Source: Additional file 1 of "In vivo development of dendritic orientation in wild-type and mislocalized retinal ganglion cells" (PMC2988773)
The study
The authors film single retinal ganglion cells (RGCs) in living, anaesthetised zebrafish embryos to learn how their dendrites develop, and test whether a cell's position in the retina matters, using heart-and-soul mutants.

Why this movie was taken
It is a slow time-lapse of an RGC in a non-mutant retina (the cell in Figure 2), part of the basic description of dendrite growth. The cell expresses isl2b:MGFP, a membrane-targeted GFP driven by an RGC promoter, shown in greyscale; it outlines the cell body and its processes. Single panel; frames are maximum projections of multiphoton stacks. Apical (towards the outer retina) is up; basal (towards the inner limiting membrane) is down. RGC axons leave the cell body basally; other neurites are called dendrites. Images were taken every 30 min to 2 h between 41 and 47 hours post-fertilization (the figure legend says from 40). Intervals are uneven, many file frames are repeats, and no clock or scale bar is visible in the frames supplied.

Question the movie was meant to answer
Where around the cell body do dendrites extend, and does their distribution between the apical and basal sides change over time?

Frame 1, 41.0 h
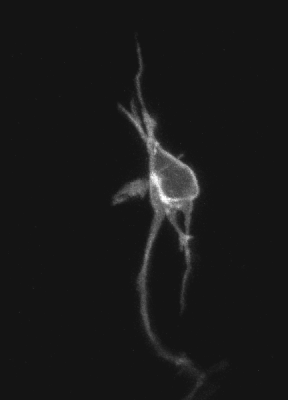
A retinal ganglion cell is building its receiving and sending ends at the same time. In the mature retina its dendrites collect input from amacrine and bipolar cells in the inner plexiform layer, apical to the cell body, while its axon runs basally to the fibre layer and on to the brain. Newborn zebrafish ganglion cells are known to detach and retract a neuroepithelial-like apical process and grow an axon directly from the basal side (PMC1636330). The open question is whether dendrites emerge only from the apical side, or from all around the cell and are then sorted.

At 41 h this cell is already polarised but not yet one-sided. Its axon, the thickest and longest neurite, leaves the base and bends far below, probably as it joins the fibre layer. The soma tapers apically into a stalk bearing several processes, one long and thin; whether that one is a new dendrite or a remnant of the old apical process cannot be told from a single frame. By the study's definition dendrites are also basal: slender neurites descend beside the axon. A broad, sheet-like protrusion extends from one flank and a short spike from the other, both resembling exploratory growth. Membrane-targeted GFP concentrates along the flank of the dim nucleus that faces the axon base and round to its basal edge, probably in Golgi and other secretory membranes.

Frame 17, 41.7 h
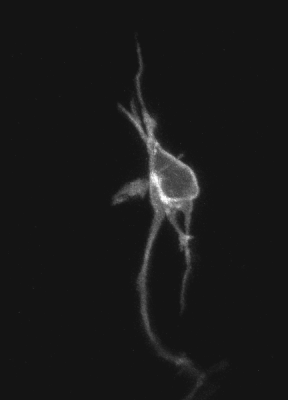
The ganglion cell shows no new growth or retraction over this interval: the apical processes, the flank sheet and spike, the basal dendrites and the axon all keep the same tips and outlines. Even the fine ragged edges match. In a living neuron, filopodia and sheet-like protrusions usually remodel within minutes as actin turns over, so a match this exact almost certainly means one recorded time point is being repeated. It should not be read as evidence that the dendrites have stabilised.

The cell therefore still carries dendrites on both its apical and basal sides, and the question of whether the basal ones persist stays open. Whether the long apical process is a dendrite or a remnant is also unresolved, since that depends on seeing it branch, hold or withdraw at the next true time point.

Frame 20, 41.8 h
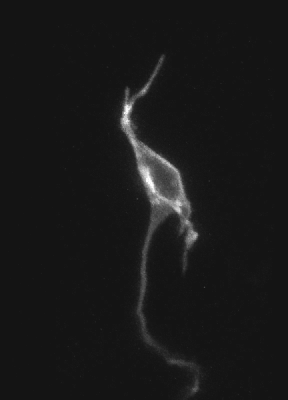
The ganglion cell is pruning its exploratory neurites while keeping its apical-basal axis. The flank sheet and opposite spike have gone, so they were transient protrusions, probably withdrawn as their actin disassembled without stable microtubules or adhesion to hold them. The basal dendrites persist but are shorter, with a swelling partway along and a thin tip beyond it. This begins to shift the balance toward the apical side, though one retraction does not show that basal dendrites are being eliminated.

Apically, three processes have become two on a longer, brighter common stalk, and the longer one now bends sharply. That remodelling could suit a young dendrite, but a withdrawing apical remnant remains possible. The axon keeps its course from a broad, tapering base, as the most stable neurite. The soma has narrowed, perhaps squeezed by neighbours or seen from a slightly different angle.

The true interval is probably 30 min to 2 h, so these changes were not necessarily abrupt.

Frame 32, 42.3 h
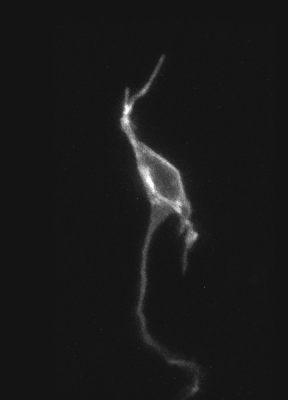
The ganglion cell shows no growth or retraction over this interval. Both apical tips, the kink in the longer process, the basal swelling with its thin tip and the axon's course all match the previous frame, so this is almost certainly the same recorded time point held again. The match says nothing about whether the pruning has stopped or the remaining dendrites have stabilised.

At this recorded stage, the cell still has neurites on both its apical and basal sides. Its brightest internal membrane lies along one side of the nucleus and continues round its basal edge toward the base of the basal dendrites. This is probably Golgi and related secretory membrane, which could supply the neurites, but membrane-targeted GFP cannot identify the organelle or show which neurite is being supplied. The next true time point should show whether the basal swelling is a dendrite being resorbed or a site of renewed growth.

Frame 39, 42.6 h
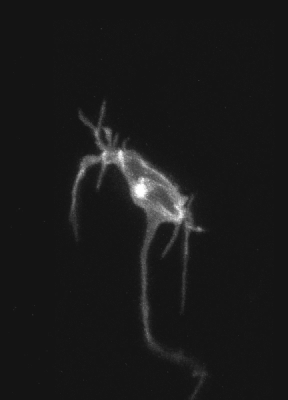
The ganglion cell has switched from sparse to widespread dendrite outgrowth, from both poles. The basal side has regrown: one dendrite now reaches well past the earlier tip, with a shorter one beside it and short side protrusions. This weakens my earlier suggestion that pruning was shifting the balance apically.

At the apical end, the long kinked process is gone and the stalk is shorter and tilted, now carrying a tuft of fine, partly forked processes. Withdrawal of an apical remnant followed by sprouting would fit, but so would remodelling of a young dendrite. One long process leaves this pole yet arches back basally, so a dendrite's origin does not fix its direction.

Bright internal membrane is now a compact spot beside the nucleus, above the axon base. It is probably clustered Golgi or endosomes; a role in supplying the new growth is a guess. The axon keeps its basal origin and overall course while the dendrites are replaced around it.

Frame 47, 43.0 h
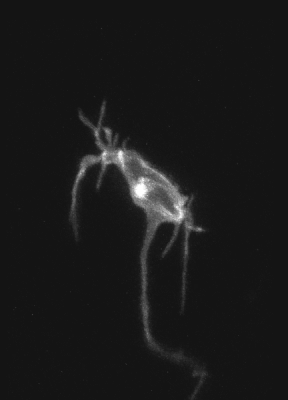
The ganglion cell shows no growth or retraction over this interval. Every apical twig, the arching process, the basal dendrites and the axon keep the same tips, so this is almost certainly the same recorded time point held again. It cannot tell us whether the new dendrites have stabilised or how fast they grew.

At this recorded stage, the cell's dendrites are clustered rather than spread evenly around the soma. One group comes from the apical stalk and the other from a basal corner beside the nucleus, clearly separate from the broad cone that gives rise to the axon. The basal dendrites are therefore not branches of the axon, and the cell probably has two local zones where the cortex favours protrusion, perhaps through local actin assembly or adhesion; a membrane marker cannot test that. The next true time point should show whether both groups persist or one is withdrawn.

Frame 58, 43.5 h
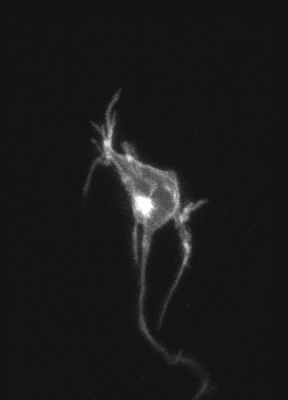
The ganglion cell keeps dendrites at both poles but is replacing individual branches within each group. Apically, the tuft now rises from a narrower stalk and has one dominant upright dendrite with short side twigs, while the arching, basally directed process is much shorter. At the basal flank, the long dendrite has grown by roughly 40% and become thicker and uneven near its base, and its side spike has grown into a stouter branch. Such thickening could reflect delivered membrane or invading microtubules, though this marker cannot show either.

The short basal dendrite beside it has gone, and a slender process now descends on the axon's other side. With a blunt protrusion on the apical shoulder, this weakens my idea of just two protrusive zones.

The soma is rounder, and the bright internal membrane, probably Golgi or endosomes, appears larger and lies just above the axon base. The axon persists with a slimmer base. Basal dendrites are therefore being turned over, without yet being eliminated.

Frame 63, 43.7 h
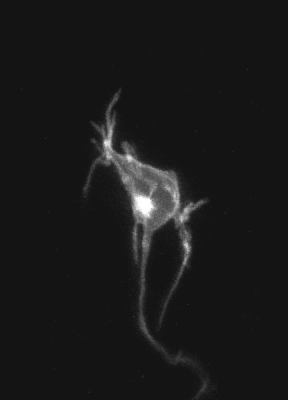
The ganglion cell shows no growth or retraction over this interval. The apical tuft, the shoulder protrusion, the forked basal-flank dendrite, the slender process beside the axon and the axon itself all keep the same tips and outlines, so this is almost certainly the same recorded time point held again. It does not show that branch turnover has paused.

At this recorded stage, the slender basal process leaves the soma through its own root, separated from the axon by a clear gap, so it is a separate neurite rather than an axon branch. The bright internal membrane, probably Golgi or endosomes, sits just above both roots, yet the longest basal dendrite and its stout side branch arise from the opposite flank. Proximity to this cluster therefore does not by itself predict where a dendrite grows longest, although membrane carriers too small to see here could travel to any neurite.

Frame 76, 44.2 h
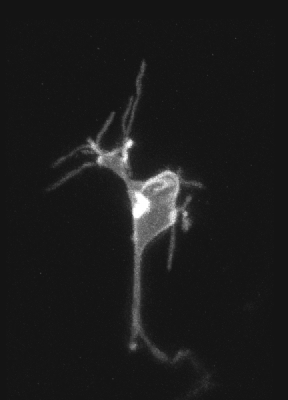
The ganglion cell is shifting its dendrite growth toward the apical side. The apical stalk has lengthened and widened into a webbed expansion with two bright corners: one sends a long and a shorter process apically, the other fans several processes outward. This spreading probably turns one trunk into two branching sites, though membrane GFP cannot show the actin or microtubules involved.

On the basal flank, the long dendrite and its stout branch have been replaced by a short, swollen stub and a straight, shorter process, suggesting retraction with some regrowth. A new side process leaves the apical shoulder, so outgrowth is not purely apical.

The slender process beside the axon is no longer separate; a bulb-tipped branch now diverges at the axon's bend. It may be that neurite extended along the axon, or a new axon branch.

The bright internal membrane, probably Golgi or endosomes, now lies farther from the axon base, nearer the apical stalk. Supply to that arbor is plausible but untested.

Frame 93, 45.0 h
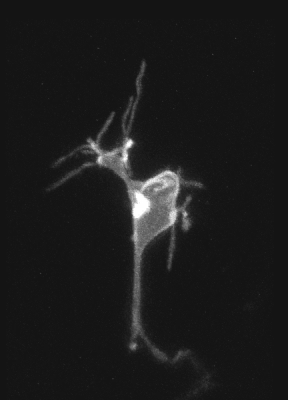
The ganglion cell shows no growth or retraction over this interval. The webbed apical stalk and its fans, the flank processes and the bulb-tipped branch at the axon's bend all match to their tips, so this is almost certainly the same recorded time point held again. It cannot show whether the apical shift is lasting, and the earlier basal regrowth is reason for caution.

At this recorded stage, what I called a swollen stub on the basal flank is better described as a small forked process: a thin neck joins it to the soma, with one limb pointing apically and a thicker, beaded one basally. Beading could mark membrane gathering as a neurite withdraws, but a small growing tip can look similar. The straight basal dendrite arises close by, so this patch of soma still supports neurites in both directions. The next true time point should show which limb survives.

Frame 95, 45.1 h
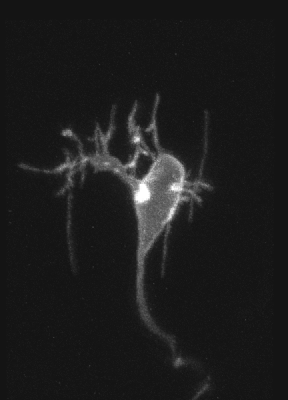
The ganglion cell is turning its apical stalk into a dendritic trunk and branching from several sites at once. The webbed expansion has become a thick trunk leaning sideways, bearing many short twigs. The longest earlier apical process is gone, so the arbor loses reach apically, but the trunk now carries branches farther sideways than before. Actin-rich filopodia, a few later stabilised by microtubules, would give this pattern, but membrane GFP cannot show either.

Outgrowth is no longer mainly apical: a long process descends from the trunk's far end, new ones rise from the soma's apical surface, and the small forked process on the flank has given way to a tuft, near which a thin process runs apically. Bright membrane now gathers at the tuft's root, possibly a local supply. The straight basal dendrite appears to persist, so my apical shift was at best partial.

The bulb-tipped branch has left the axon's first bend, and a similar bright knob now sits nearly a soma width farther along the axon, where the axon kinks. It may be the same tip advancing along the axon, or a new swelling after that branch withdrew. The axon persists on a more curved course.

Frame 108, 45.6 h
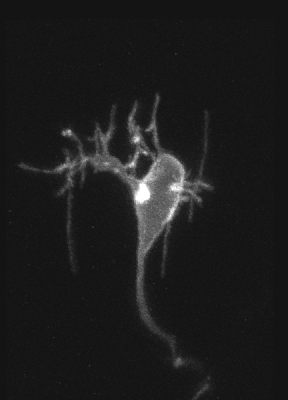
The ganglion cell shows no growth or retraction over this interval. The trunk's twigs, the flank tuft, both long basally directed processes and the axon keep the same tips, so this is almost certainly the same recorded time point held again, and it cannot show that the new arbor has stabilised.

At this recorded stage, the largest cluster of bright internal membrane, probably Golgi or endosomes, sits right where the trunk leaves the soma, with a smaller patch at the root of the flank tuft. In other neurons, Golgi positioned toward one dendrite favours that dendrite's growth, so this cluster may be helping the trunk thicken, but its position alone cannot show whether it leads or follows that growth.

Neurites from the trunk and from the soma's apical surface appear to meet in a closed loop. Sister dendrites rarely fuse, so they probably touch or simply overlap in the projection.

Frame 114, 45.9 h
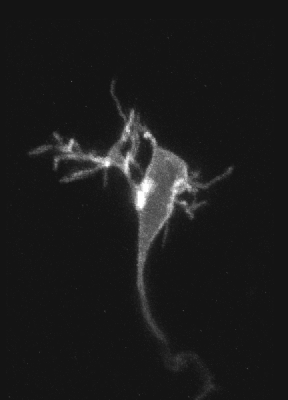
The ganglion cell is consolidating its trunk arbor and losing much of its basal reach. The trunk's crowded twigs have been replaced by a few thicker branches that spread sideways from one bright node, as if a few branches are being kept while others withdraw. The long process that descended from the trunk's far end is gone; the only basally directed spike on the trunk is short and arises near the node, closer to the soma. The straight basal dendrite is shorter and fainter. Basal outgrowth reversed once before, so this is not yet elimination.

Apically, neurites from the trunk and soma now converge on one peak, from which a thin process extends. The enclosed gaps have multiplied, so contact or bundling between sister dendrites is plausible, though projection overlap remains possible.

The flank tuft is sparser, with one longer outward process and a small fork. The bright internal membrane, probably Golgi or endosomes, has stretched slightly along the soma's edge below the trunk, and the patch at the tuft's root is rearranged without clearly growing. Both arbors therefore keep membrane nearby. The axon persists, and the bright knob at its kink has given way to a dimmer loop.

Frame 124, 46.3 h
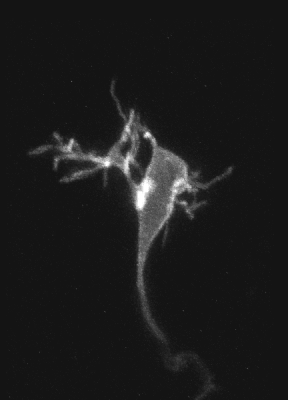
The ganglion cell shows no growth or retraction over this interval. The thin apical process, the sideways branches at the bright node, the flank tuft, the faint basal dendrite and the looped axon all keep the same tips, so this is almost certainly the same recorded time point held again. It cannot show that the thicker branches have been stabilised.

At this recorded stage, most of the cell's dendrites arise from the trunk, the apical surface and the flank, while the tapering base gives rise mainly to the axon and has only one faint, straight dendrite close above it. Yet many branches run sideways rather than apically, so the site where a dendrite emerges and the direction it grows remain separate questions. The bias could reflect outgrowth being suppressed near the axon or favoured by apical cues, but this membrane marker cannot distinguish them, and earlier basal regrowth means the bias may not last.

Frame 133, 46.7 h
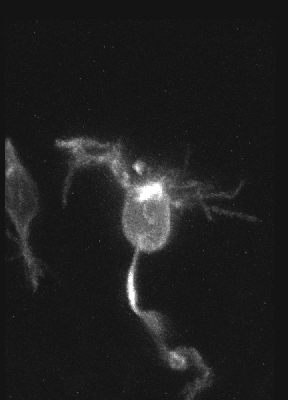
The ganglion cell's soma now lies basal to its dendrites, which leave from its apical half, while the smooth, rounded basal half gives rise only to the axon. The distal axon loop has barely moved, supporting its being the same cell, and the sideways trunk and bright membrane stay at nearly the same depth. Yet the soma's widest part lies about half a soma width farther basally. The spray of slender processes at the apical shoulder is therefore probably the former flank tuft, left behind as the soma settled past it. Late-arriving zebrafish ganglion cells are known to migrate basally past amacrine cells (PMC4529032).

Branch loss adds to the bias: the faint basal dendrite and the apical loops are gone, leaving a compact bright body beyond the soma, either a pruned fragment or a process seen end-on. One trunk branch still turns basally, so origin is more biased than direction. Since basal dendrites regrew before, permanence is unproven.

The soma is oval, and its two membrane patches, probably Golgi or endosomes, are one apical cap, suiting directed supply without proving it. A bright axon stretch and the swelling beyond could be membrane in transit or local bunching.

A second labelled cell lies within a field that was previously dark there. It may have switched on isl2b or entered the imaged depth; a change of depth or tilt could exaggerate the soma's shift.

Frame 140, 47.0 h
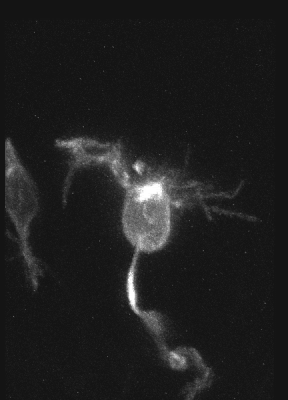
The ganglion cell shows no growth or retraction over this interval. The sideways trunk with its basally turned branch, the shoulder processes, the apical membrane cap and the looped axon all keep the same outlines, so this is almost certainly the same recorded time point held again. It cannot show that the apical arbor has stabilised.

Over the recorded hours, this cell put out dendrites from its base and flanks as well as its apex, regrew basal ones after losing them, and ended with dendrites only on its apical half. That fits exploratory outgrowth followed by selective loss, together with a soma that ended basal to its arbor, better than outgrowth restricted to the apex from the start. Contact with amacrine neurites in the forming inner plexiform layer may hold the apical branches in place while the soma settles, but those partners are unlabelled here.

A sideways shift of the imaged field does not explain the soma's new position, because the distal axon and the trunk kept their places and the neighbour lies where the field was already being imaged. A change of imaging depth or viewing tilt remains possible, so settling is likely rather than proven.

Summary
This ganglion cell kept one persistent axon while repeatedly rebuilding its dendrites, so its dendritic polarity emerged from exploratory growth, branch loss and probably movement of the soma. At 41.0 h its axon already ran basally, an apical stalk bore several processes, and slender neurites descended beside the axon. By 41.8 h its flank protrusions were gone and its basal neurites shorter. By 42.6 h it had sprouted from both poles, and at 43.5 h individual branches were being replaced while the longest basal dendrite grew. At 44.2 h the apical stalk had become a webbed branching site, and by 45.1 h a thick, twig-bearing trunk. By 45.9 h fewer, thicker branches remained and basal reach was shrinking. At 46.7 h the soma lay farther basally and dendrites left only its apical half. Actin-driven protrusion with selective microtubule stabilisation probably underlies this turnover, but membrane-targeted GFP shows neither. Only eight views are distinct and the file holds each for about the same number of frames, although the real intervals were uneven. The times therefore give order, not measured intervals; rates and brief events are unknown.

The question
Partly answered. This cell extended dendrites apically, basally and from its flanks (41.0, 42.6, 44.2 and 45.6 h), so outgrowth was not restricted to the apex. Their distribution did change: basal dendrites shortened, regrew by 42.6 h, declined by 45.9 h and were no longer visible at 46.7 h, repeated at 47.0 h. The shift was not steady, and it concerns where dendrites arise more than where they point, since one trunk branch still turned basally at the end. Loss of branches is only part of it: the trunk stayed at nearly the same depth while the soma's widest part moved basally by about half a soma width, so flank dendrites probably became apical ones. The final bias rests on a single distinct view, in which depth or tilt could have changed. A second non-mutant cell filmed in the same study also goes from dendrites all around its soma to an apical arbor, its soma moving basally away from that arbor in the last view. Two cells cannot show that the bias is lasting or typical.

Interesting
The bright internal membrane, probably Golgi or endosomes, lay along the nucleus's axon-side flank and basal edge at 41.0 h, at the trunk's root by 45.6 h and in an apical cap by 47.0 h. In cultured hippocampal neurons the Golgi relocates to each newly leading dendrite, and dispersing it disrupts dendrite polarity (PMC4338060). Here it may bias dendrite growth or follow it, and the last step may reflect the soma moving past the membrane. The relocation is fairly certain, its role is not. Image Golgi and centrosome markers at short intervals, then displace the Golgi.

The dendrites at 47.0 h spread sideways on both sides, the trunk farther apically than the opposite spray, as the soma lay basal to them. The arbor may be anchored in the forming inner plexiform layer while the soma settles. Confidence is low. Label amacrine cells and nuclei, follow soma and dendrite depth together, then remove the amacrine cells.

The axon had a bulb-tipped process at its bend at 44.2 h, a bright knob farther along at 45.1 h, and a bright stretch beside a swelling at 47.0 h. These could be a dendrite tip advancing along the axon, a transient branch and separate swelling, or later membrane transport or early stress. Confidence is low. Use faster, lower-dose imaging with microtubule and vesicle markers, following the cell longer.

